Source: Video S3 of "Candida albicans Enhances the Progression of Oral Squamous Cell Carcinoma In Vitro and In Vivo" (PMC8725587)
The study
The authors ask whether Candida yeasts influence the behaviour of oral squamous cell carcinoma cells, using human cancer cell lines in culture and mouse models. In culture they compare untreated cells with cells given live Candida albicans or live Candida parapsilosis.

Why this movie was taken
It is the C. parapsilosis condition of a cell migration assay; companion movies show untreated cells and cells with C. albicans. Human HSC-2 oral carcinoma cells were grown to confluence around a 500-µm culture insert. The insert was removed to leave a cell-free gap, and live C. parapsilosis was added at a ratio of 1 tumour cell to 4 fungal cells. Imaging was with a CytoSMART Lux2 camera; the methods describe a 24-h time-lapse. Single greyscale panel of transmitted-light images, with no fluorescent marker. No clock is printed and the frame interval is not given. Scale bar 200 µm; the blue logo is the camera maker's.

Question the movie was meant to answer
How do the HSC-2 cells move and behave over time around the gap when live C. parapsilosis is present?

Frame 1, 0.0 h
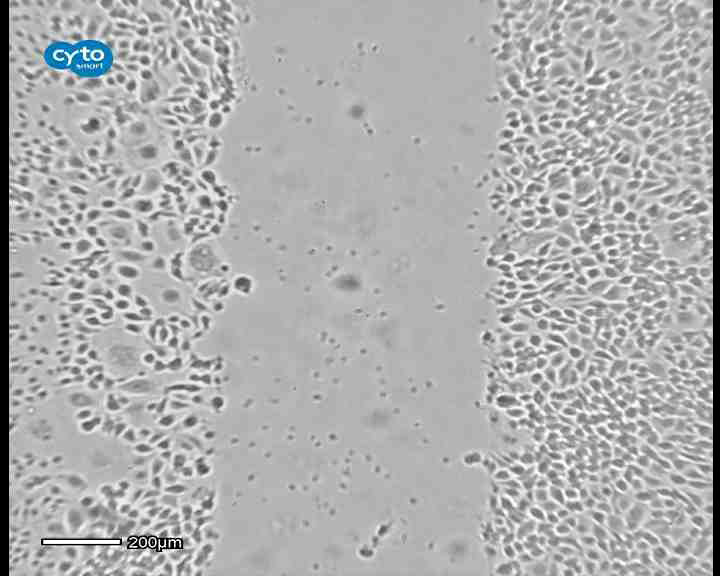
Two sheets of HSC-2 oral carcinoma cells face each other across bare substrate, newly able to migrate because the insert that confined them is gone. In epithelial sheets generally, cells at such a free edge lose contact on one side, extend actin-driven lamellipodia, grip the substrate through integrins and pull followers along by cell–cell junctions; proliferation behind them can add to closure over a day. The experiment asks how this behaviour runs with live *C. parapsilosis* present, a yeast that can bud and form pseudohyphae but not true hyphae, and could act through contact, secreted products or nutrient depletion.

Migration has barely begun, if at all: both margins are still fairly straight, few broad protrusions are visible, and the gap measures roughly 650 µm by the scale bar. The sheets differ. One is tightly packed with small polygonal or spindle-shaped cells; the other is looser, mixing compact cells with large, flat, well-spread ones, perhaps polyploid or more differentiated. A few rounded cells at the edges may be loosely attached, dividing or dying. The small dots scattered singly and in pairs over the gap are probably the added yeasts, some perhaps budding, though debris cannot be excluded without a label.

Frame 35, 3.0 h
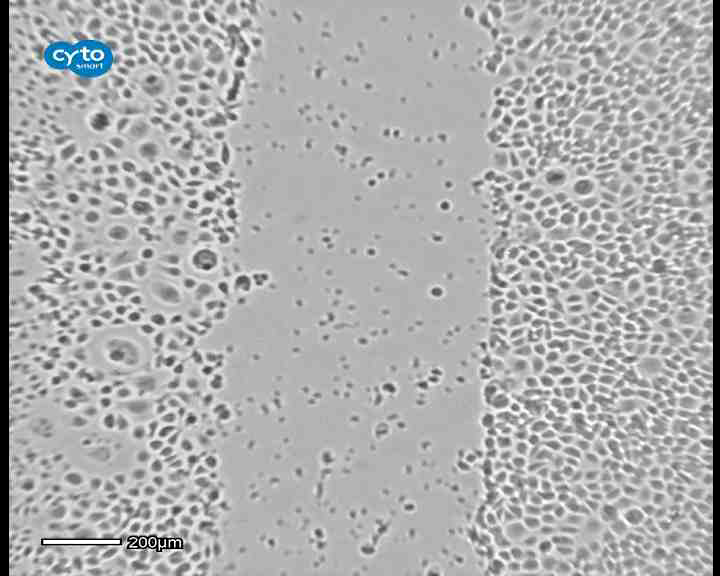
The HSC-2 sheets have changed shape more than they have migrated. Within the first half hour, many spindle-shaped cells shorten into compact, cobblestone-like polygons, and this form largely persists. Such a fast change suggests cytoskeletal contraction and altered adhesion, probably as the cells adjust to insert removal, fresh medium or temperature. Untreated HSC-2 sheets compact in the same way just as quickly, so the yeasts are not needed for it. Some large, flat cells also draw in: one near the looser sheet's margin becomes compact and dark by about 1.5 h, through retraction, mitotic rounding or early death, and no division follows.

The margins gain only a few tens of micrometres, mostly locally, with no broad lamellipodia, so the leaders have not begun sustained advance. Meanwhile the presumed yeasts roughly double the area they cover in the gap and become more clustered, including a small cluster beside a protruding rounded cell from 2.5 h. Untreated gaps stay almost free of such particles, which supports reading them as yeast. Budding probably contributes, but settling from the medium could also add particles.

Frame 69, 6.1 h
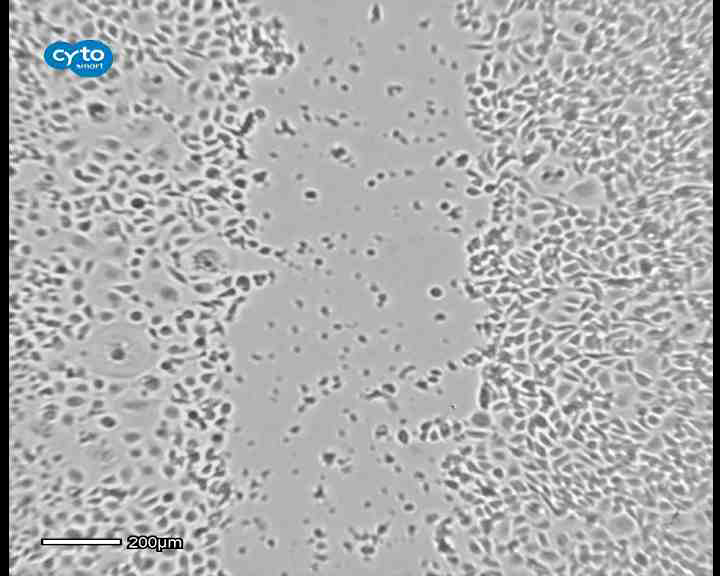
The HSC-2 sheets now start real but uneven migration. Cells in the dense sheet lose their cobblestone form from about 4 h and become elongated and more separated, so the earlier compaction was reversible. Renewed actin protrusion and junction remodelling probably drive this, loosening cells enough to move past one another.

From about 4.6 h, the dense sheet bulges into the gap along one stretch, advancing up to about 100 µm, with a file of rounded cells or particles ahead. The looser sheet sends out narrow cell strands near its large flat cells, while much of its margin barely moves. The large cell that had compacted there re-spreads, arguing against early death or completed mitosis.

The yeast-like particles no longer increase much and do not form filaments. Many look 10–20 µm across, so they are probably budding clumps, with blur adding to their apparent size. Most stay fixed in place rather than crawling, and untreated gaps lack them, so loose tumour cells are unlikely to be more than a few of them. Untreated sheets have closed well over half of a similar gap by 5 h, so migration starts late here, but one field of each cannot show that the yeasts cause the delay.

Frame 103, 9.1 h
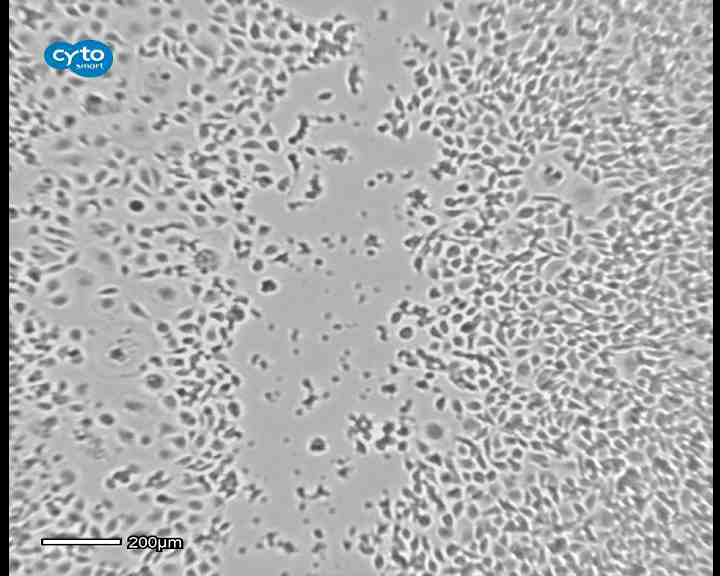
The dense HSC-2 sheet has shifted into broad collective migration, advancing roughly 150 µm along most of its margin in 3 h, much faster than before. It fills the bay beside its earlier bulge by about 8.6 h and catches up with the file of rounded cells ahead. Cells near the front become rounder and more widely spaced, while those behind stay packed and often elongated toward the gap. This density gradient favours active crawling and spreading over proliferative pushing, probably with leaders relieving crowding so that followers can move.

The looser sheet advances substantially only at one end, where the gap narrows to about 200 µm; elsewhere about 400 µm remains. Its narrow strands have not grown into a leading front, and the large flat cells stay in place.

Particles in the gap are fewer as singles and gathered into clumps and short chains, some near the margins. Adhesion among loose tumour cells, yeast clustering or budding could each contribute; chains alone do not establish pseudohyphae. The yeasts have not visibly stopped migration.

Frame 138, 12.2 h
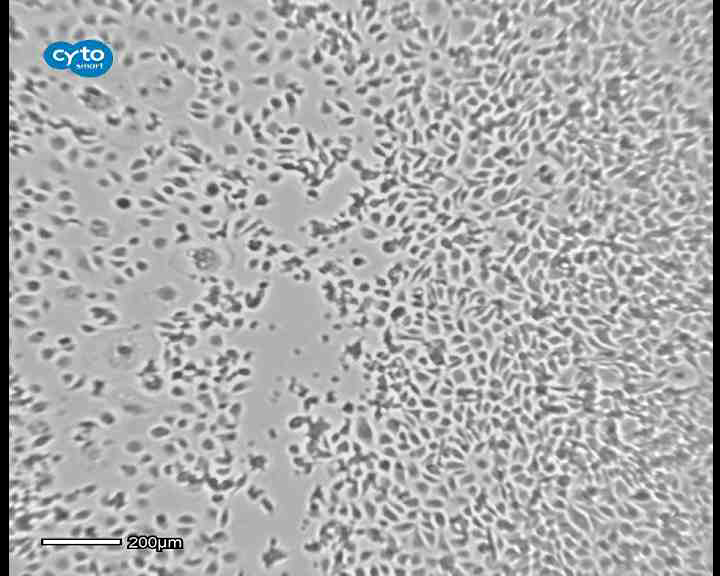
The dense HSC-2 sheet keeps crawling as a collective, and the two fronts now meet. Much of its margin advances another 150–200 µm in 3 h, and a large flat cell near its edge travels about 165 µm with its neighbours, so the sheet carries embedded cells along. The movement reaches far behind the front: small cells deep in the sheet shift more than 100 µm, streaming past a large cell there that moves less than 20 µm. With cells behind the front now less packed, this again fits crawling and spreading that draw in cells from behind, rather than a push from cell division.

Closure proceeds by bridging. Cell chains span the narrow end by about 9.6–10.7 h and then fill in, and a second bridge forms beside a large flat cell by about 11.7 h, isolating a small pocket. Below it a gap of nearly 200 µm remains, because the looser sheet's margin there has hardly moved.

Clumps in the gap merge into the advancing front. Most had stayed fixed on the substrate, so they are probably yeast clumps overrun or swept up by the front, with some loose tumour cells possible among them. No fungal overgrowth or filaments are evident.

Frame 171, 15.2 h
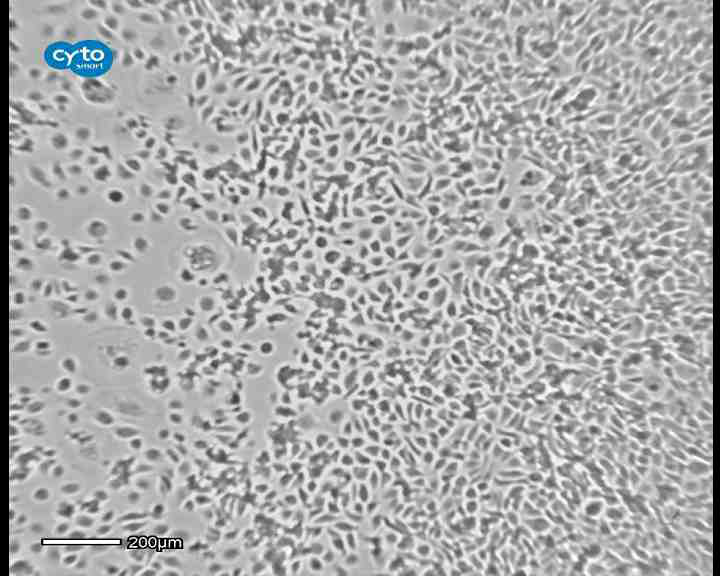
The HSC-2 sheets are completing closure, and the dense population does not stop at first contact. The isolated pocket shrinks from both sides and fills by about 14.6 h, while cells bridge the gap's lower end from about 13.7 h. The remaining opening is a short slit, about 70–130 µm wide, closing mainly by advance of the dense sheet. Where the fronts met earliest, densely packed cells now extend another 150–200 µm into formerly sparse territory. This suggests that contact alone does not arrest the migration; the density difference probably favours continued flow, although without labels, mixing or looser-sheet cells bunching cannot be excluded. The looser sheet's large flat cells hardly move, and the space around them is emptier of small cells.

Dark, grainy clusters are now more evident along the seam and, with bright spots, inside the dense sheet. They could be budding yeast clumps, rounded or dying tumour cells, or piled-up cells. No clear filaments appear, so a yeast contribution remains unproven.

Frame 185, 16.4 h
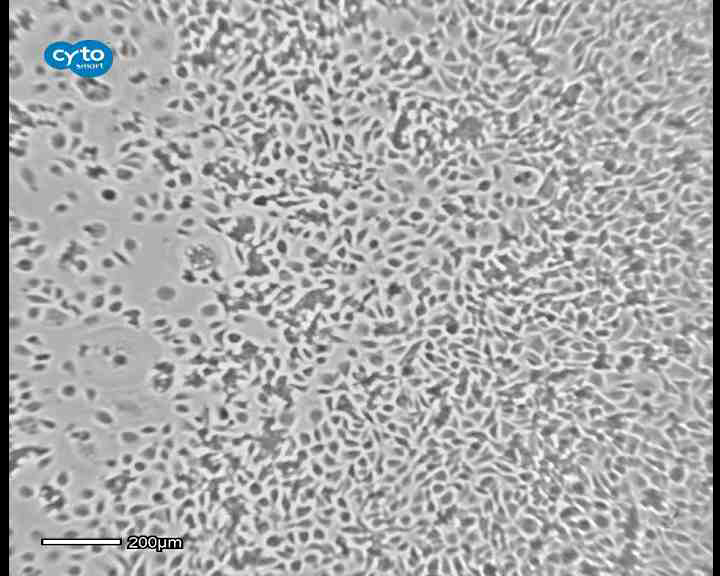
The HSC-2 sheets nearly finish closing the gap. Cells fill the lower part of the last slit by about 15.8 h, leaving a pocket about 100 µm long that shrinks but is still open. Crawling and spreading from both edges remain the likeliest cause, since so short an interval leaves little time for proliferation to contribute. Deep in the dense sheet, some elongated cells become shorter and more polygonal, perhaps as the directional pull weakens there.

The whole dense sheet still streams toward the seam, by about 65–80 µm near it and about 40 µm deeper in. The looser sheet's large granular cell stays in place, and a large cell embedded in the dense sheet moves under 20 µm, so small neighbours pass it. The looser territory remains sparse, so closing the gap has not evened out cell density.

The dark clusters along the seam merge into smoother patches tens of micrometres across, some appearing by 15.6–15.8 h and persisting. Their quick formation favours existing cells or yeasts gathering over fungal growth alone; piled-up tumour cells and yeast microcolonies remain indistinguishable, and no clear filaments emerge.

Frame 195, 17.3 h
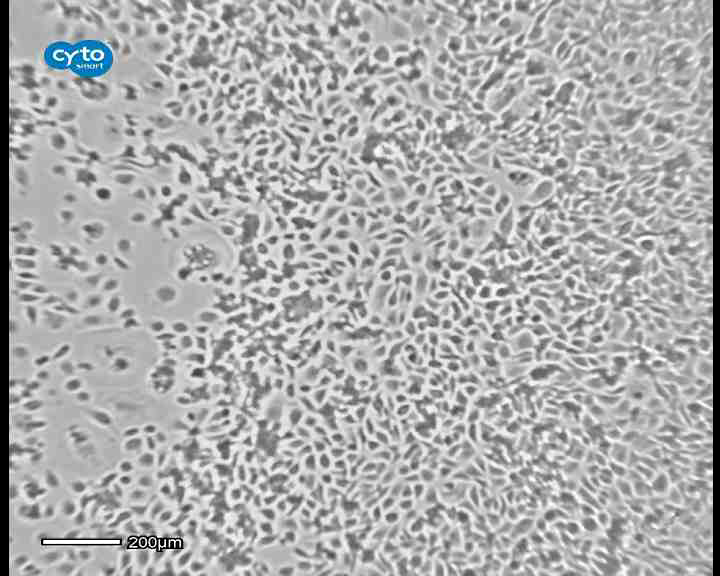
The HSC-2 sheets have closed the last visible pocket along the seam, but the dense sheet keeps flowing. Cells cross the pocket by about 16.7 h and it is no longer distinct by 17.3 h. Cells behind the seam meanwhile move another 35–55 µm in the same direction, so the drive to migrate outlasts the free edge. This fast finish again fits spreading and crawling more than proliferation.

Behind the seam, the dense sheet also reorganises locally. From about 16.7 h, wedge-shaped cells line up radially around a small pale centre, and this rosette-like pattern persists. Just beside it, a large pale area about 80 µm long emerges, with small cells around or over it. In other epithelia, such patterns can form around contractile junctions, an extruding cell or a large flat neighbour; the last seems plausible here, but no extrusion is visible.

The looser territory stays sparse, and its large granular cell holds its position. Several dark seam patches keep changing outline while travelling with the sheet. No filaments appear, but *C. parapsilosis* grows mostly as smooth, yeast-form communities at 37 °C on glucose [PMC9241547], so their absence says little about yeast growth.

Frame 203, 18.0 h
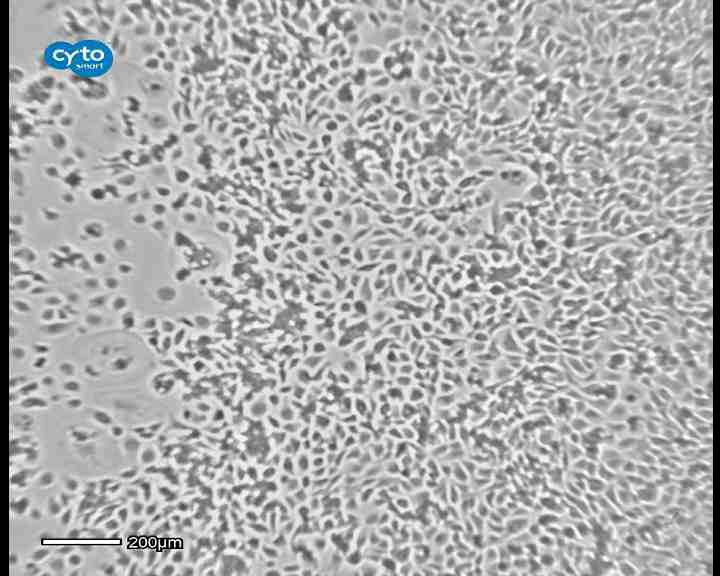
The HSC-2 layer keeps moving after closure: small cells of the dense sheet stream about 40 µm further toward the sparse territory, and the crowded edge gains about 25–40 µm on either side of the granular cell. With no free gap left, the difference in crowding between the two sides is probably what keeps the flow directed.

Within this stream cells also exchange neighbours. The radial, rosette-like arrangement behind the seam persists until about 17.8 h, then gives way to cells lying roughly parallel to their migration direction; the adjacent pale area also shrinks and is no longer distinct. Another radial group with a pale centre appears nearer the seam by about 17.9 h. Such short-lived patterns fit shifting traction better than fixed structures, weakening my earlier reading of a large flat neighbour, although small cells may simply have covered one.

The looser sheet's large granular cell stays in place, but its broad pale rim becomes less distinct and its granular centre more irregular as dark cells crowd it from about 17.8 h. It may be retracting or being overlapped; death is not established. The dark seam patches still change outline without filaments, so a yeast contribution remains unresolved.

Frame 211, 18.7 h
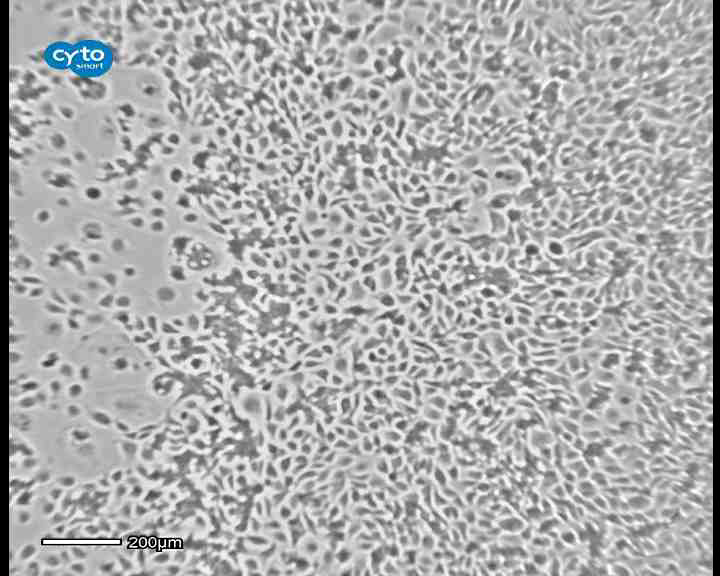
The HSC-2 stream continues toward the sparse territory, by about 35 µm behind the seam, and its crowded edge gains a similar distance. Crowding is now concentrated along that edge. From about 18.3 h, the dark seam patches link into a more continuous, branching band facing the sparse territory. Joining within tens of minutes favours existing cells or yeasts being gathered by the flow over yeast division alone; no filaments emerge, and yeast may still lie among the cells.

Beside this band, a broad, pale, rounded cell becomes conspicuous by 18.3 h and persists. It could be a large cell rounding or being squeezed upward, but neither division nor extrusion is visible. The radial group nearby loosens as spindle-shaped cells slide past its pale centre, supporting transient traction patterns.

The looser sheet's granular cell draws into a more compact body with bright, vesicle-like spots and remains in place. This favours retraction over simple overlap; vacuolation, stress or ingested material could explain the spots, but death or yeast uptake is not established.

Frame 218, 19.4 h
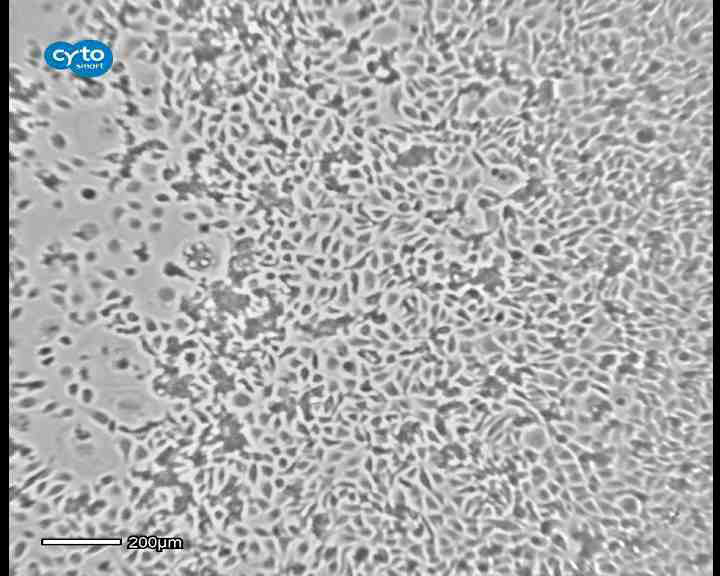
The HSC-2 stream carries the crowded seam about 30–35 µm further into the sparse territory, and the seam's fine structure changes as it goes. The branching dark band opens in places by about 19.1 h as small cells or pale spaces appear; one patch becomes compact at 18.8 h, then shrinks. Similar smooth patches sharpen deeper in the dense sheet, so clustering is not confined to the seam, and across the layer the dark patches do not decline. Local joining and splitting fits cells or yeast clumps being rearranged through changing adhesion and contraction, while the total they occupy slowly grows. No filaments emerge, though yeasts may be among the cells.

The pale, rounded cell beside the band draws in to a smaller, darker body by about 19.2 h and hardly moves, favouring contraction over completed extrusion or division.

The looser sheet's granular cell again shows a broad pale rim around its ring of bright vesicle-like spots. This weakens my earlier reading of whole-cell retraction: its centre probably condensed while its spread edge was partly covered. Vacuolation remains plausible; its persistent spreading argues against imminent death.

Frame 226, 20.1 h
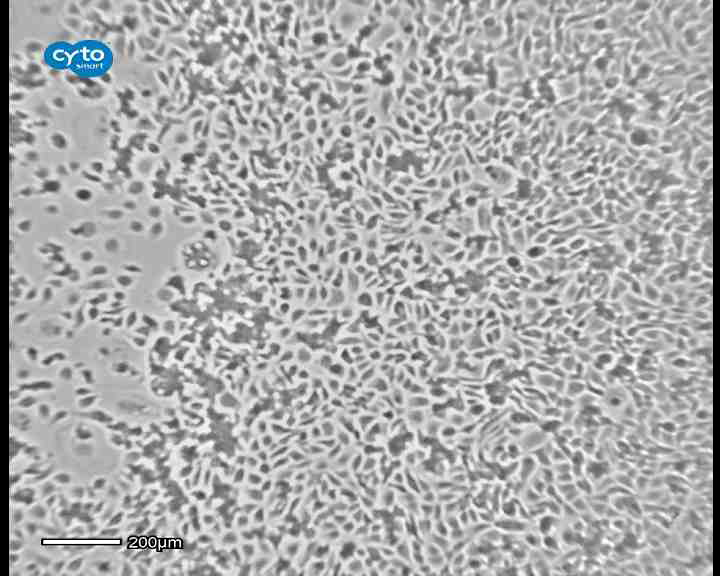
The HSC-2 layer stays continuous and keeps advancing: cells behind the seam move about 30 µm toward the sparse territory, and the crowded edge gains about 25–50 µm, most where it borders sparse cells beyond the granular cell. Along the seam, separated patches link again from about 19.6 h into a more continuous band by 20.1 h, with a sharper edge against one large flat cell. Small cells may be gathering where that cell's spread edge gives them little room to crawl, so the front slows there while moving on elsewhere.

Bright, rounded spots among the patches from 19.7 h could be cells lifting out of the layer, narrow spaces between cells, or yeasts. No filaments emerge, though a yeast-form colony would not need them.

Deeper in the dense sheet, a rounded pale cell becomes elongated while its neighbours slide past, probably deformed by traction and crowding. The looser sheet's granular cell keeps its vesicle-like spots and its position, supporting persistent vacuolation over imminent death.

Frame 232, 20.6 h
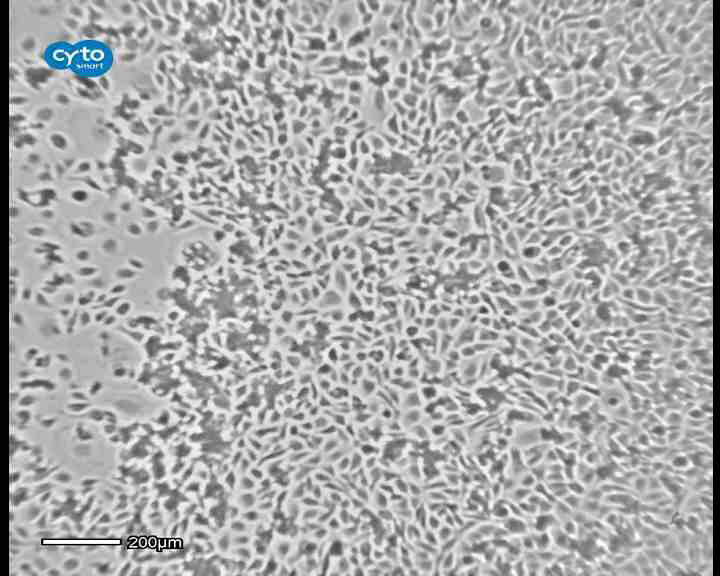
The HSC-2 stream slows slightly but carries cells another 25 µm toward the sparse territory, and the crowded edge gains about 10–30 µm. The seam band is still joined in places, while by 20.5–20.6 h small individual cells and bright spaces break it up elsewhere. Just behind it, a dark cluster spreads at about 20.2 h, rounds up by 20.4 h, and has largely dispersed by 20.6 h. Such local gathering and loosening fits transient cell contacts and contraction, but dark patches over the whole layer do not decrease, so yeast growing or collecting among the cells is not excluded.

Deeper in the dense sheet, one smooth cluster shifts roughly 30–40 µm toward the seam with the flow. The vesicle-bearing granular cell and the large flat cells of the looser sheet stay nearly put. They probably adhere more strongly and act as obstacles, so the flow is turned into crowding beside them.

Bright spots appear around another cluster by 20.6 h. They could be rounded cells, debris or yeasts; no filaments are visible.

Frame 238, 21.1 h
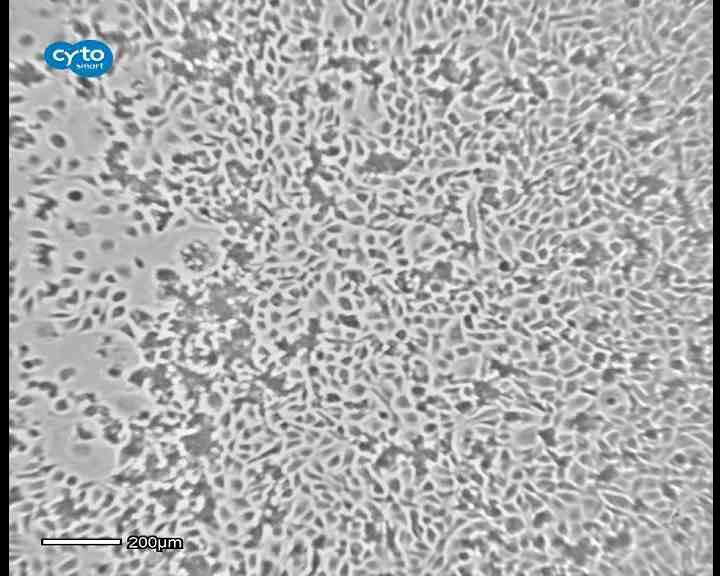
The HSC-2 cells keep flowing steadily, with the crowded edge gaining about 10–25 µm on the sparse territory. A pale, triangular spread cell in the dense sheet shifts roughly 30–40 µm with its small neighbours, and large embedded cells there are carried about 20 µm, close to the pace of the cells around them. The vesicle-bearing granular cell barely moves. Large size alone therefore does not anchor a cell; stronger adhesion or where it sits in the flow probably matters too.

One compact, dark cell beside the granular cell creeps a similar distance out along the bare-looking side, ahead of the crowded edge behind it.

The cluster just behind the seam that had mostly dispersed re-forms from about 20.7 h and persists, and a smooth seam patch becomes more compact. Repacking of tumour cells could do this, as could yeast clumps carried together by the flow. The bright spots among the patches persist without filaments, so yeasts there remain possible but unproven.

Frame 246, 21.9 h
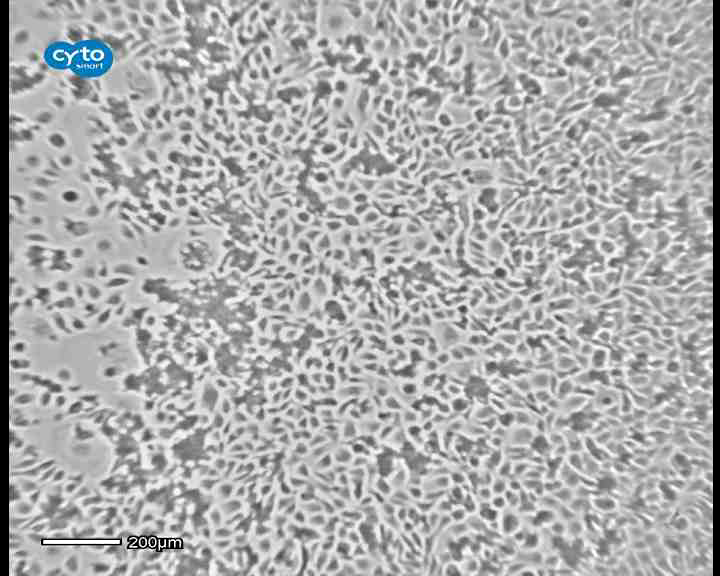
The HSC-2 cells push the crowded front visibly further into the sparse territory. Its edge gains about 45 µm on both sides of the granular cell, more than the roughly 25 µm flow behind it, so cells at the front are spreading out as well as being carried. The spread cell that was triangular moves another 35–45 µm and becomes oval, and a dark neighbour travels with it and rounds up. This fits shared flow and squeezing more than independent wandering.

The compact cell that crept out beside the granular cell lengthens from about 21.4 h, and by 21.9 h it is continuous with the crowded patch behind it. It looks like the tip of a small protruding group, although followers may simply have caught up.

The cluster behind the seam stretches and links with seam patches. Nearby, a pale rounded cell broadens from about 21.4 h, then narrows by 21.9 h without dividing, probably through spreading followed by compression. The granular cell stays put. Bright spots persist without filaments, so a yeast role remains unproven.

